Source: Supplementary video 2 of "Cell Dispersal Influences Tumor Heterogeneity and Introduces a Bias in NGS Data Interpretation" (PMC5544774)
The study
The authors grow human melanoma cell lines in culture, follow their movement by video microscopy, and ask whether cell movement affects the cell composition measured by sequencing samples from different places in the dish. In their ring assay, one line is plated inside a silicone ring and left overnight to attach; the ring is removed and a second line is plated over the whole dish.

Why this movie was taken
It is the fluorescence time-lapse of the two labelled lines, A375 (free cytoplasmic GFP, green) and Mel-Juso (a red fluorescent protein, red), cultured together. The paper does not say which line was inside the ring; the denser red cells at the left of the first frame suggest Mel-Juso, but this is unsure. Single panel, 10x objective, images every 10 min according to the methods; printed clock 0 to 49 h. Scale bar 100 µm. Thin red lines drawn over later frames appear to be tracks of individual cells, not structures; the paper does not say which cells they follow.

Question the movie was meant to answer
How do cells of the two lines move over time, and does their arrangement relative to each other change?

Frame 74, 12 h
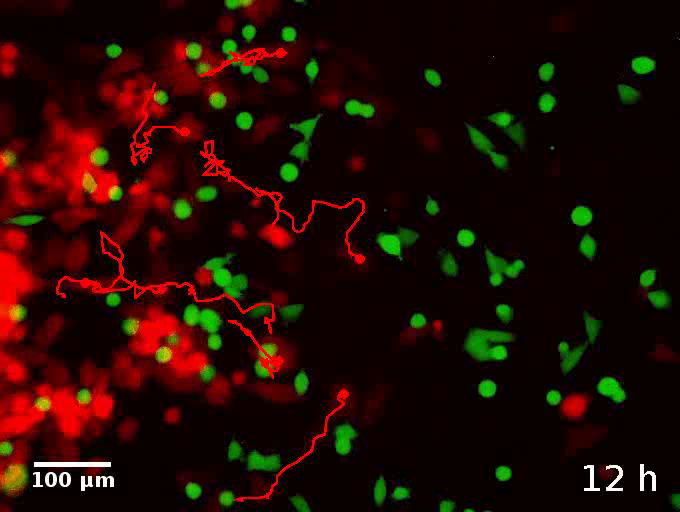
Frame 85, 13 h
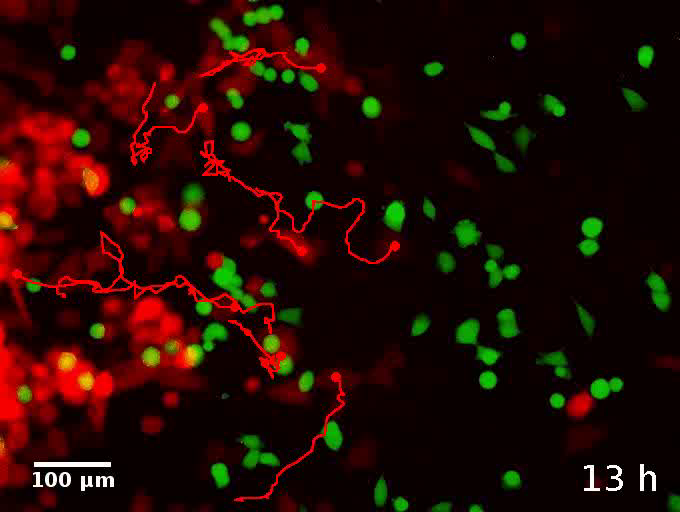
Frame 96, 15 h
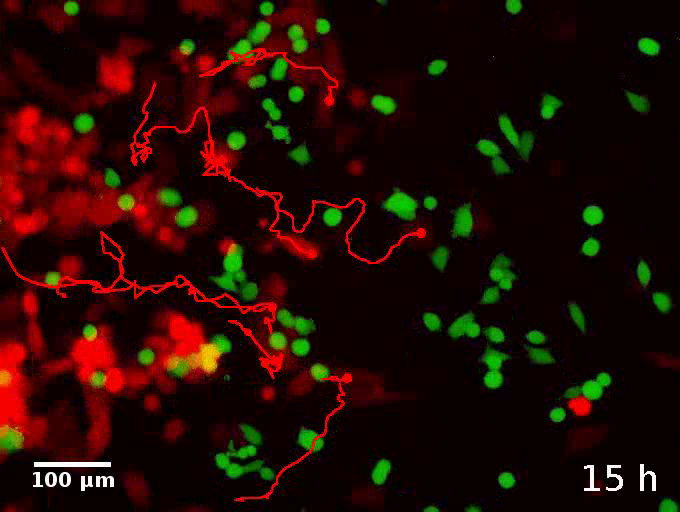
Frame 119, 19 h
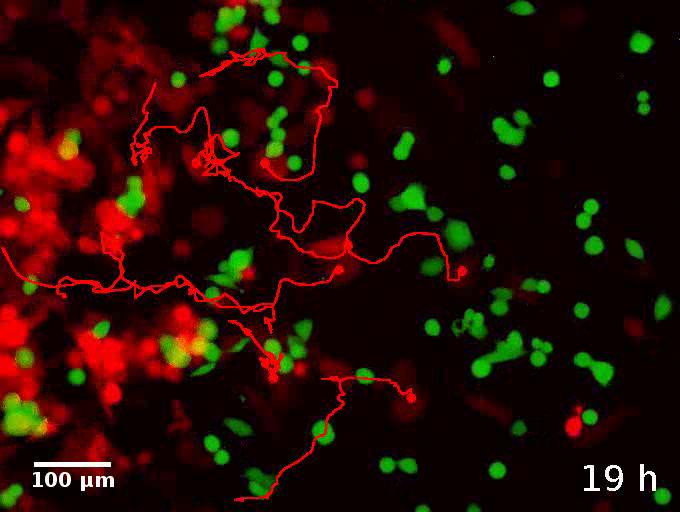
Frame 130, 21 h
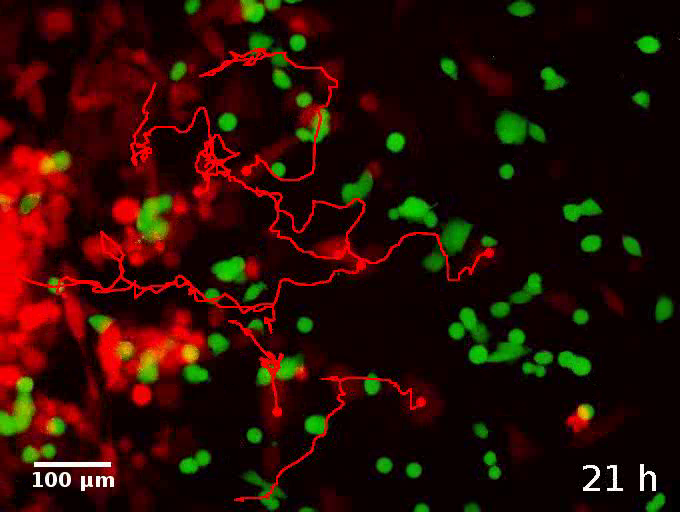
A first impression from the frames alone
A375 overlap with bright Mel-Juso rises in a few hours, then holds above chance. Seen (measured in the notes): the share of crowd A375 area over bright Mel-Juso goes from about 16-20% in the first 10 h to 40-55% after 16 h, crossing from below to above chance placement. Inference: contacts stay reversible, so a sustained excess implies capture, preferential entry or slower exit, not just time to mix. The timing could reflect maturing Mel-Juso clumps becoming tall or adhesive enough to trap weakly attached A375. A375 division inside islands, or blur widening the Mel-Juso area, could contribute.

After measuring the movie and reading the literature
A few cell clumps hold neighbouring melanoma cells
In one filmed field of two human melanoma lines, A375 cells lie over bright Mel-Juso clumps no more than chance for about 10 hours, then about one and a half times chance until hour 46, on two to four clumps at a time, before most of the excess fades.

Two melanoma lines share a dish: scattered green A375 and crowded red Mel-Juso. The first reader said A375 come to lie over bright Mel-Juso more than chance after about half a day and then stay so, perhaps because clumps capture them.

What cannot be tested comes first. There is one field, neither other movie is a control, and there is no z-stack, adhesion block, label swap or inert control. Broken tracks leave the cell budget open.

The rise is real, with corrections. The white scale bar sits in the crowd and counts as green on red; including it reproduces the reader's early 16-20%. Without it, A375 are at chance for 10 h, above chance in 11 of 11 blocks from 9.8 to 46 h (ratio 1.30-1.78 with bright area held fixed), and near chance afterwards (1.15). Bleed-through and drawn tracks do not explain it. It is not general: from frame 81 to 281, two to four large clumps per sampled frame carry more A375 than chance, 32 of 54 clump sightings against 6 of 28 before, and several large clumps carry none. Dim Mel-Juso are under-occupied at 33-45 h.

A375 do not enter more often, but leave less often: 0.86 exits per hour early (35 tracks on bright red), 0.28 at 21-33 h (28 tracks). Shifted tracks also show a fall, because clumps coarsen, yet real exit falls further: 0.82 of the null early, 0.40-0.53 at 11-45 h, and the low exit holds in 14 of 15 threshold and epoch settings. After 45 h it is no longer distinguishable. A375 positions follow earlier clump positions better than later ones. They lose sharpness on clumps from 11 to 45 h, not on dark ground, which fits piling but also light scatter. Against capture, they move as fast on clumps as elsewhere, and in 11-21 h counted exits exceed entries, 22 to 12.

Reversible retention on some clumps is my best account, about 45%. Shared clustering is the strongest rival, since A375 also gather with each other where there is little red; geometry and division may add.

Figure 3B of the source prints this movie, yellow patches included, to show mixing; Figure 2 and Supplemental Figure 1 give monoculture motion only. The nearest paper opened is PMC4221723, where cancer cells attach and detach from epithelial spheres for 20 h, then attach firmly. New here is the chance-corrected time course in two melanoma lines; the cause is untested.

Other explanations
(a) Shared clustering of both lines with no specific A375/Mel-Juso affinity, about 25%. A375-A375 neighbours within 26 um rise from chance (0.26 against 0.28) to 0.34 against 0.24 in the crowd and 0.41 against 0.28 in the red-poor right field. Not excluded. Against: says nothing of why bright clumps are chosen over dim Mel-Juso.

(b) Larger clumps alone (geometry), about 15%. Null exit falls by almost half. Against: overlap at constant area still exceeds chance and exit falls further than the null.

(c) A375 division in clumps, about 8% as whole cause. Possible doublings at frames 215-223. Tracked starts beside another A375 on bright red number 2, 3, 1, 8, 1 per epoch (15 in all), but isolated starts on red, mostly broken tracks, number 63, so division is poorly bounded.

(d) Preferential entry, about 3%. Entry is below the shift null in most tests and does not rise.

(e) General slowing of A375. The paper's monoculture curve declines after roughly 30 h, later than the fall in exit at 11-21 h, and tracked A375 on red are not slower. About 2%.

(f) Blur, saturation, bleed-through, drawn lines, about 2%: area-fixed threshold, bleed and line tests. The scale bar was a real artefact of the early value only.

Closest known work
PMC4221723 (opened, passages; nearest): MDA-MB-231 with MDCK spheres in 3D gel. For 20 h the cancer cells repeatedly attach and detach, then attach firmly once several gather. Same: reversible contact giving way to longer stay of motile cells on a foreign clump. Different: cancer with normal epithelium, 3D. Left as new: two melanoma lines on plastic, a chance-corrected time course, its fading after 46 h, and exit falling without entry rising.

PMC5338862 (opened, passages): melanoma single cells coalesce with aggregates in Matrigel; cites that 10% tumorigenic cells make non-tumorigenic cells coalesce. Same: single melanoma cells joining aggregates. Different: 3D, not this two-colour pair.

PMC6589087 (opened, passages): HT1080 repelled by and sorted from HaCaT; NIH3T3 intersperse. The contrasting outcome in 2D.

PMC4542310 (abstract only): invasive and poorly invasive melanoma cells co-invade in zebrafish.
PMC3906015 (abstract only): surface antigens of A375 and Mel-Juso, no co-culture.

Nine searches of openly licensed papers found no A375/Mel-Juso contact study.

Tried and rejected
Checks included the scale bar and wrongly put A375 above chance in the first 10 h (ratio 1.2-1.35); an odd early sharpness and brightness (0.48, 252) exposed it, and checks replace those numbers. The speed comparison of a check is withdrawn. Statements in my first draft that A375 are the faster line are withdrawn, and "holds throughout the crowd" is narrowed to a few clumps. Rejected: bleed-through, drawn lines, duplicate frames, growing red area alone. Failed: closing the entry, exit and division budget.

